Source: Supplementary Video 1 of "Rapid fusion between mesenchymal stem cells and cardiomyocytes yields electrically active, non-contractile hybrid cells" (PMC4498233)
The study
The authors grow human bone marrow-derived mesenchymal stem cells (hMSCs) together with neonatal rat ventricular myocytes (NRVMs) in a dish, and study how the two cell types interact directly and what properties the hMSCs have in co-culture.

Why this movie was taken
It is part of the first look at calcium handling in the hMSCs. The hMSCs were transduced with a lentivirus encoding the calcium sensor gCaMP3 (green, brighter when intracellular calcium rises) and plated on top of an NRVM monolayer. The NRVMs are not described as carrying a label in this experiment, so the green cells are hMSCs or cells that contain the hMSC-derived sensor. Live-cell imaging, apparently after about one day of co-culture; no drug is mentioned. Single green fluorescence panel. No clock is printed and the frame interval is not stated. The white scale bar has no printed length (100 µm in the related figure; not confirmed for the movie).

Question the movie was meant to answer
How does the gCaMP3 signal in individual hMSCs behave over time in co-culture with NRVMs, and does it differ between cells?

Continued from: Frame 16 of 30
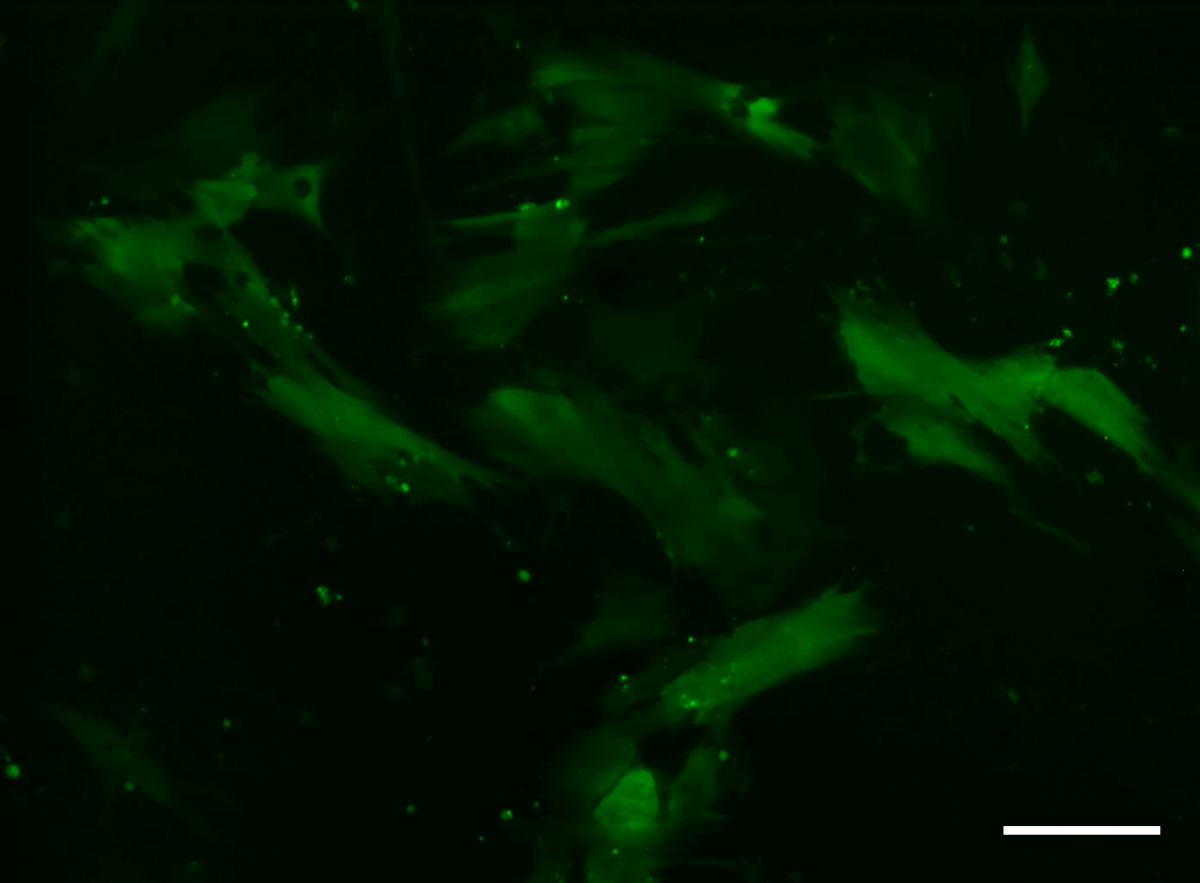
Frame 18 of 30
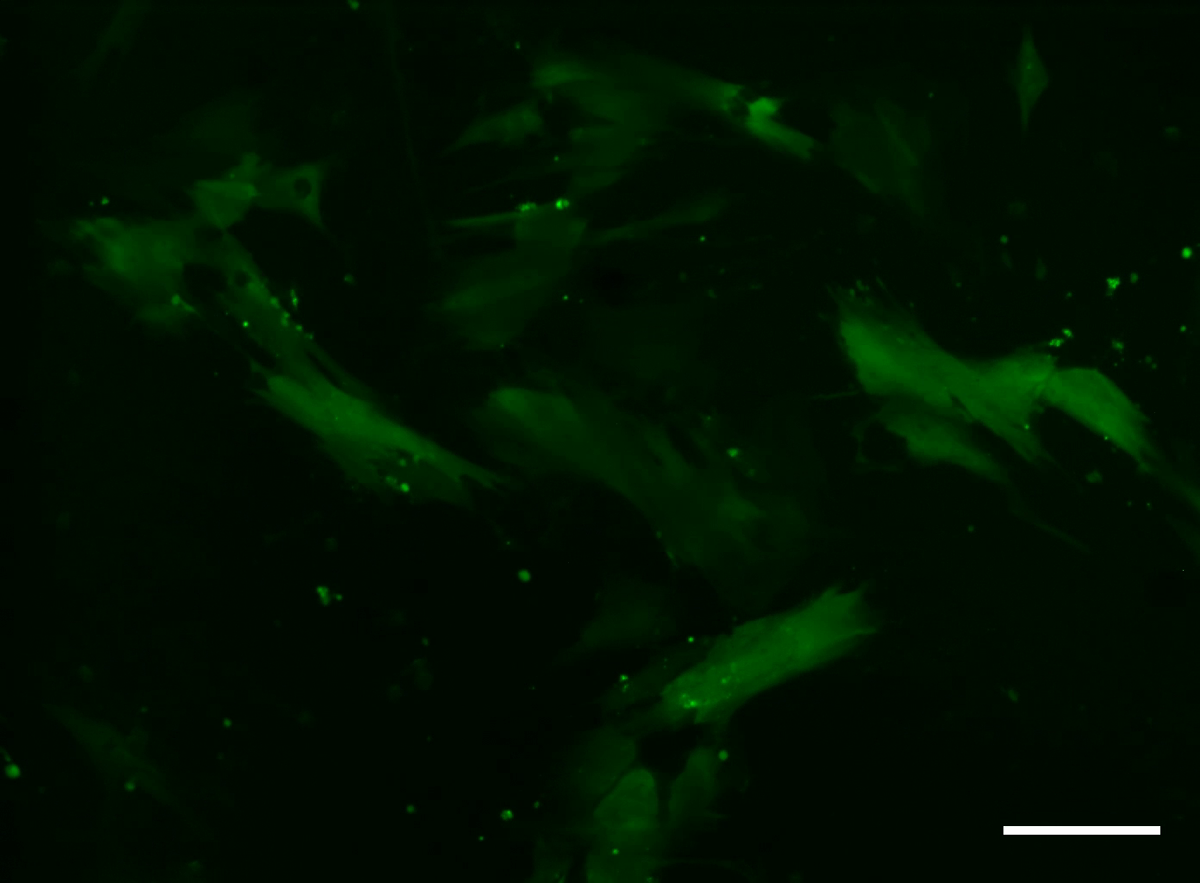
The small rounded cell now clears its calcium too, so its large rise was a transient. gCaMP3 drops clearly in each of the two intervals but is still nearly three times its starting level. The event has outlasted the shared transient in the fast responders, which are back near rest, so this cell releases more calcium, clears it more slowly or saturates its sensor. It began with a shared rise, which fits occasional capture by the beating sheet; its silence at the first one leaves an independent release possible.

At the far edge of the broad central cell, a small area brightens alone for one frame midway through these intervals, then fades while everything around it declines. No shared rise is under way, so this is probably a brief local calcium release between beats.

The large clustered cells and the cytoplasm beside the dark gap of the fan-shaped group fade gradually and remain about twice their starting level. The bright elongated cells remain steady, so the declines are calcium removal rather than bleaching.

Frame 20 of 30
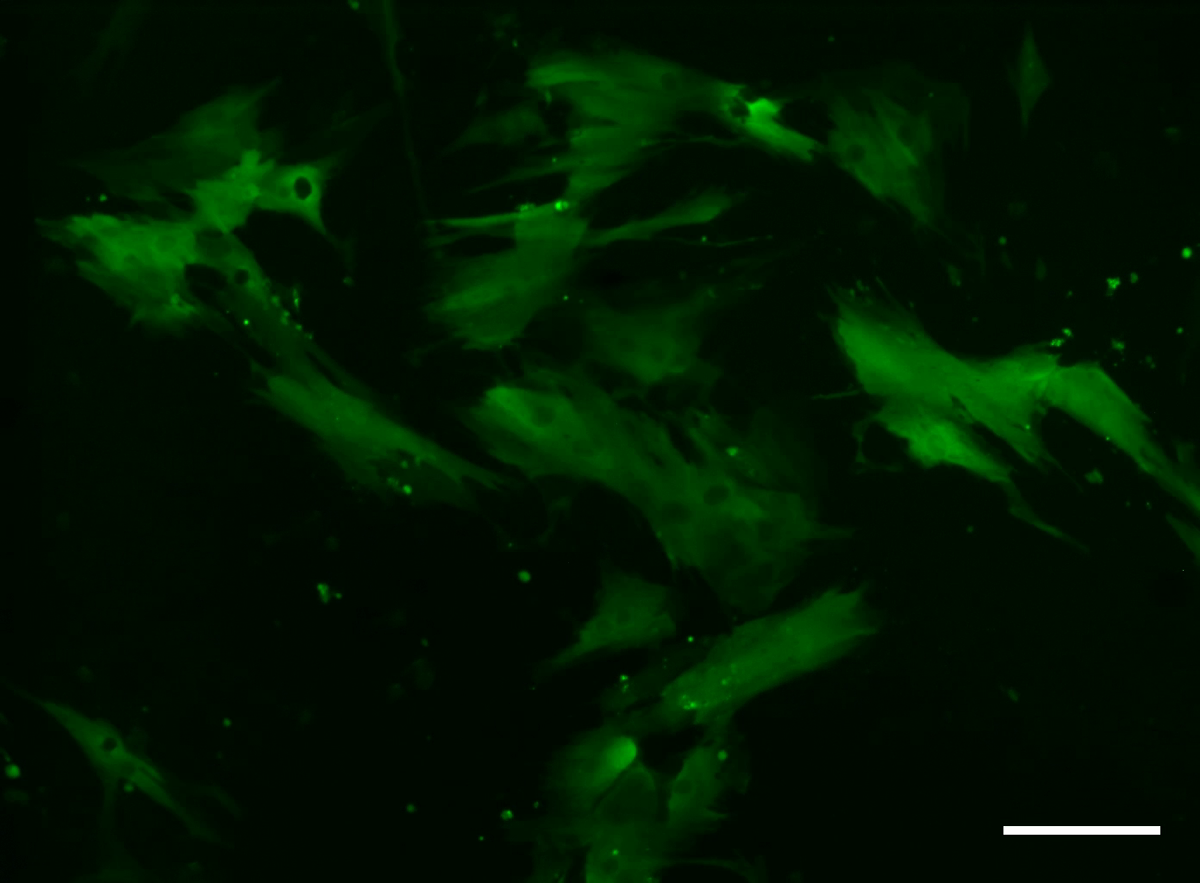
The responders raise calcium a third time, so the shared transient now looks like a rhythm. gCaMP3 stays low with at most a faint rise one frame earlier, then jumps within one interval in the broad central cell, the faint cell above it, the separate groups and the isolated spindle-shaped cell. Specks jump again in the same frame. This rise comes seven frames after the second, against eight before, fitting roughly regular pacing given the coarse sampling. Spontaneous excitation of the myocyte sheet is the likely pacemaker, and independent MSC oscillations become less likely for these cells.

The large clustered cells add this rise to calcium still left from the last, reaching nearly three times their starting signal; the small cell beside them also brightens strongly. The bright elongated and diamond-shaped cells again change little.

Below the elongated cell, the rounded pair swaps roles again. The end that rose weakly last time brightens about fivefold, while the small cell touching it ignores the event and finishes clearing. A cell still recovering from a large transient might be refractory, but it also stayed silent at the first rise, when it was at rest.

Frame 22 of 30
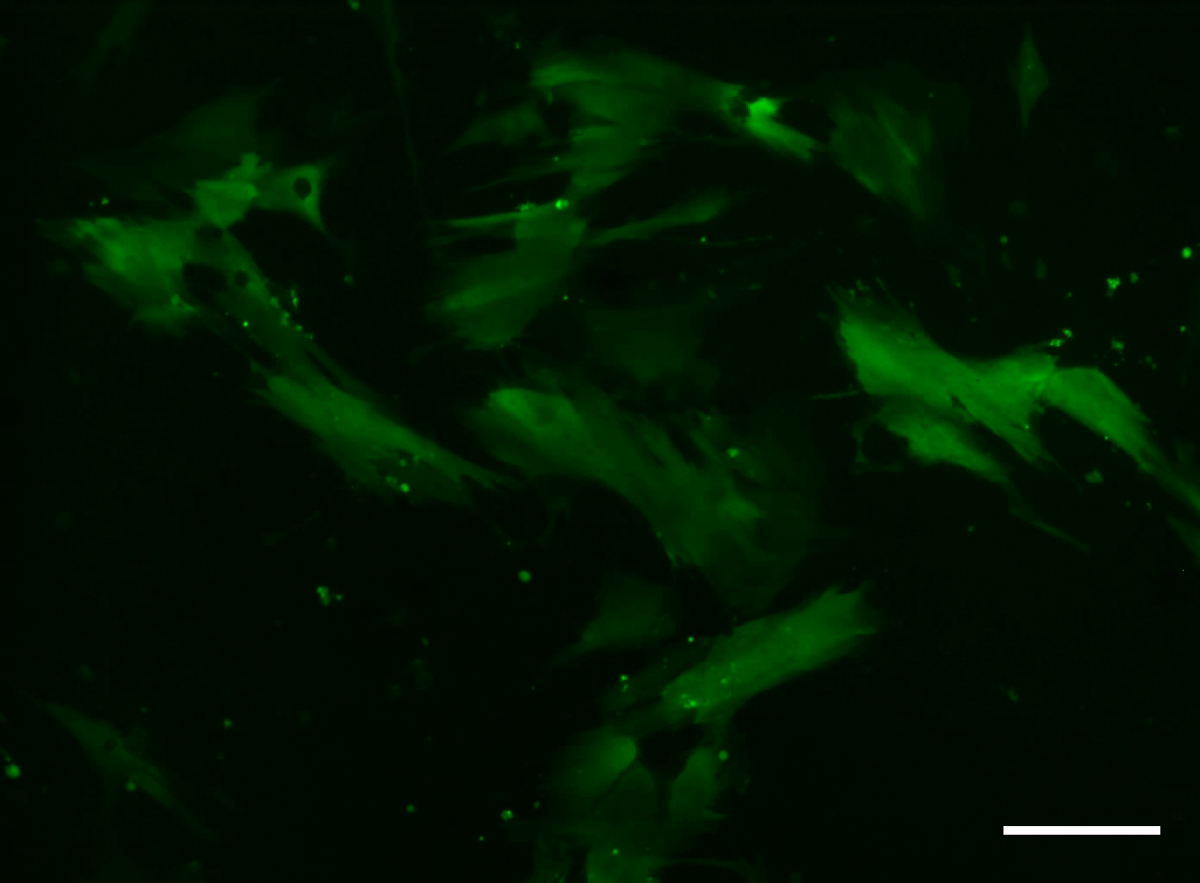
The responding cells begin clearing calcium for a third time, in the same order as before. The isolated spindle-shaped cell, the faint cell above the central one and the small cell in the cluster dim over both intervals, the first two most steeply. The body of the broad central cell and the large clustered cells peak one frame later and only then decline. The bright elongated and diamond-shaped cells hold steady, so the response types persist through three cycles.

The small rounded cell sinks close to rest, and the bright end of its neighbour fades without passing on a rise. A cell that fired at only one of three shared events may be coupled intermittently or have released calcium on its own.

The displaced specks and cell edges move back toward their resting places. The twitch appeared in the same frame as the calcium jump and is relaxing as calcium falls, so contraction shows no resolvable lag at this sampling rate. The movement extends over areas without sensor signal, which points to the unlabelled myocytes as its source, and it does not identify the sensor-bearing cells as myocytes.

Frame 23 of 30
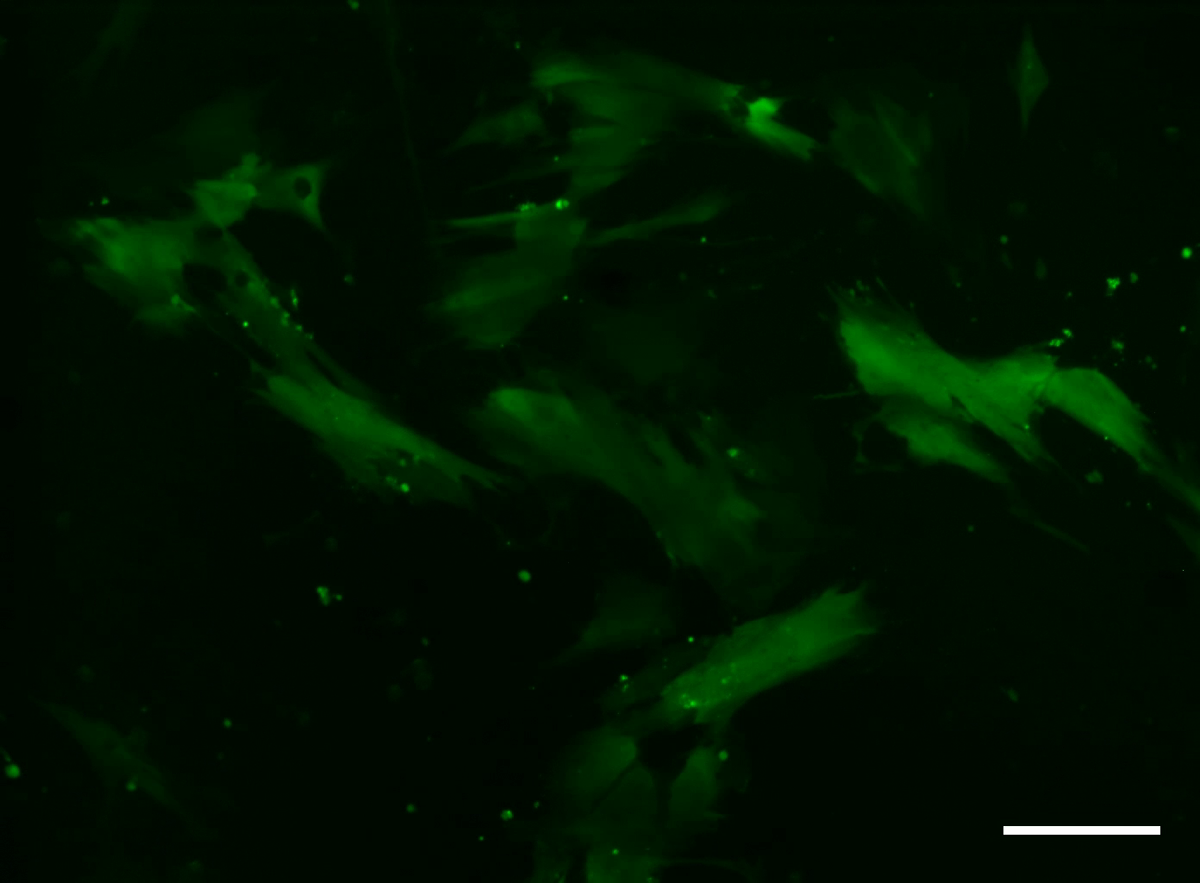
The fast responders keep clearing calcium and reach the same stage three frames after the third rise as after the first two. The isolated spindle-shaped cell and the faint cell above the central one are almost back to rest, and the broad central cell dims again. In the fast cells, release and removal therefore stay balanced from beat to beat.

The large clustered cells do not reset. Their gCaMP3 signal falls slowly and stands at about two and a half times its starting level, higher than at this stage of either earlier cycle. The cytoplasm beside the dark gap of the fan-shaped group climbs in the same stepwise way. Since the same sensor dims quickly in neighbours, the carry-over probably reflects slow calcium removal, larger release or strong saturation rather than sensor unbinding alone.

The rounded end that brightened with the third rise fades further, and the small cell touching it stays dim. The bright elongated cells remain steady, so the gain elsewhere is specific to certain cells.

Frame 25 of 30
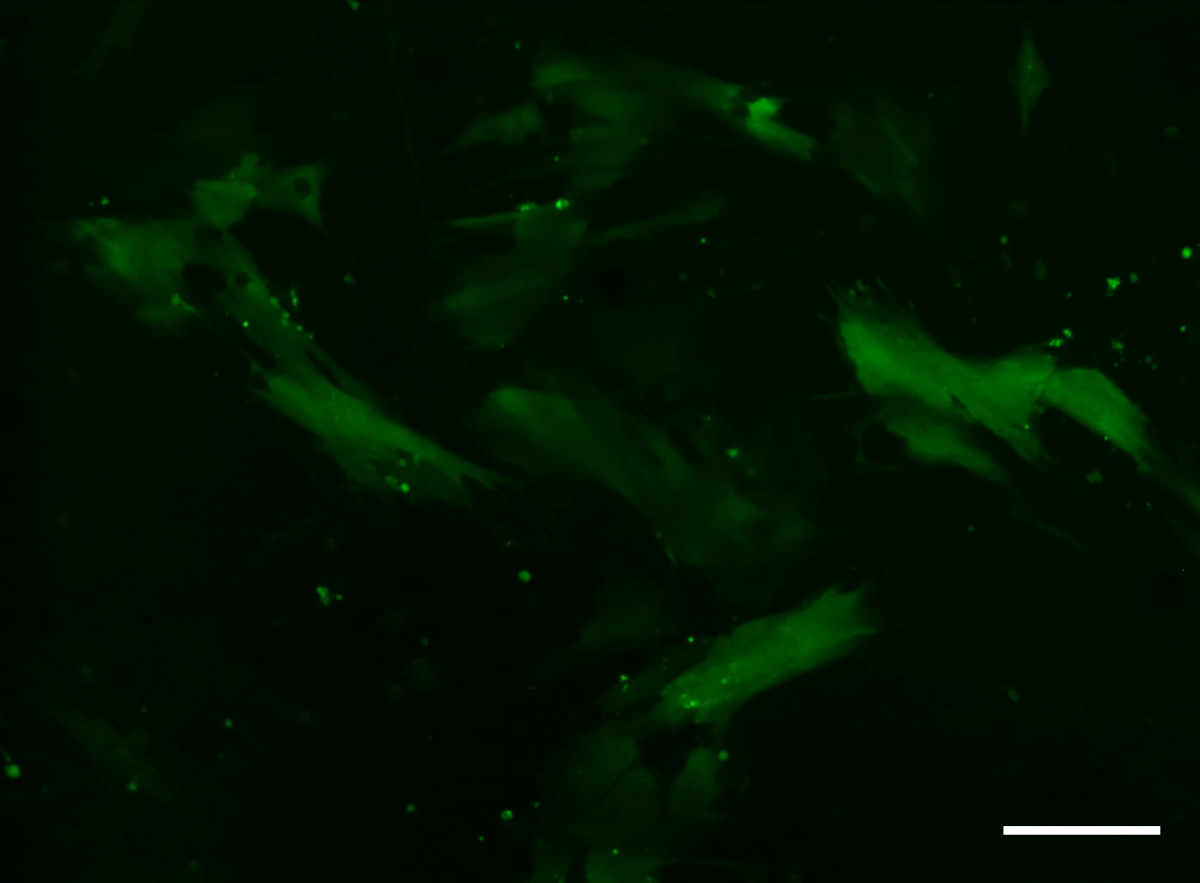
The fast responders finish their third calcium clearance and are at or near rest, whereas the slow ones carry calcium over. The faint cell above the central one is back at its starting level and the isolated spindle-shaped cell close to it; the broad central cell is nearly there. The large clustered cells are still about twice their starting signal, above the same stage of the first two cycles, and the cytoplasm beside the dark gap of the fan-shaped group fades just as slowly. The bright elongated and diamond-shaped cells change little. If the seven-to-eight-frame rhythm holds, the next shared rise is due in two or three frames.

The far edge of the central cell brightens on its own in this frame while the cytoplasm around it dims. The same area flashed briefly between the second and third shared rises. A repeated flash at one site, out of step with the sheet, suggests a local store release near that edge, in the central cell or in one overlapping it. This is the only clear calcium rise seen between beats so far.

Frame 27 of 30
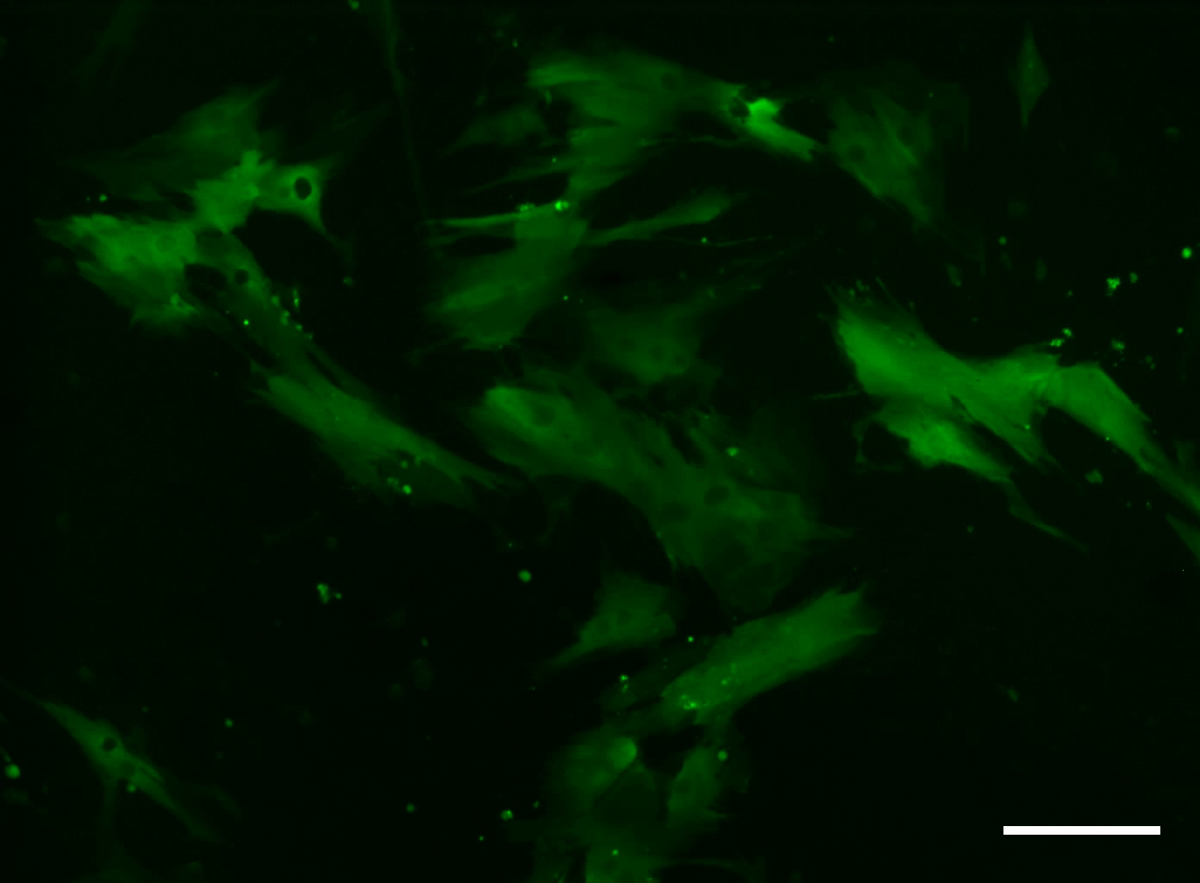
The responding cells raise calcium a fourth time, on the schedule the earlier rhythm predicted. gCaMP3 stays low for one more frame, then jumps within one interval in the separate groups, the broad central cell, the faint cell above it and the isolated spindle-shaped cell. Specks jump in the same frame once more. The four rises begin eight, seven and seven frames apart, so a regular pacemaker, probably in the myocyte sheet, explains them better than independent MSC oscillations.

Both the small cell and the large cells of the cluster respond, the large ones again from a raised level. The bright elongated and diamond-shaped cells change little, so the split holds through four cycles.

Before the shared jump, the central cell's edge lost the glow it had shown alone, so that was a brief calcium rise rather than a lasting feature of an overlapping cell. The same region now brightens with the rest, around more than one dark nucleus. A multinucleated cell, overlapping cells or fusion could all look like this. Below the elongated cell, the rounded end brightens again while the small cell touching it stays silent.

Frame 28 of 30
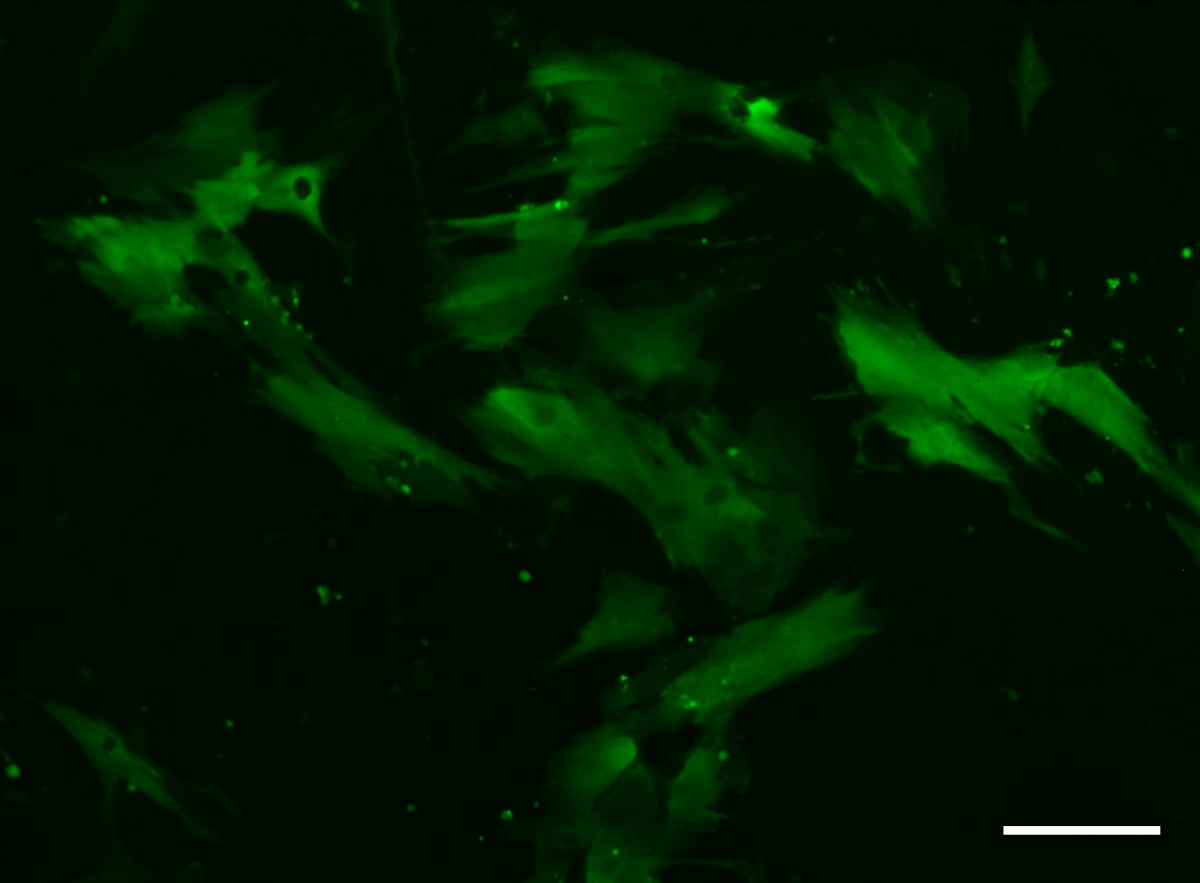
The fourth transient reaches its crest at different times in different cells. Only the fastest have turned to clearance: the isolated spindle-shaped cell dims modestly and the small cell below the central one slightly. The broad central cell brightens further, as do the large clustered cells, parts of the fan-shaped group and the rounded end below the elongated cell. Since the upstroke is shared, the later crest of these cells suggests slower removal, longer release or slower sensor loading, rather than a later trigger.

The faint cell above the central one holds its cytoplasmic signal, but its nuclei stop standing out because the nuclear regions brighten. Calcium entering the nucleus after the cytoplasm would do this if a little sensor lies there; a focus change as the cell relaxes could do the same. In the streaked cell of the fan-shaped group's far side, nuclear contrast also fades while lengthwise streaks sharpen, again consistent with relaxation. Some displaced specks have already moved back.

The bright elongated cells stay steady, keeping the split between response types.

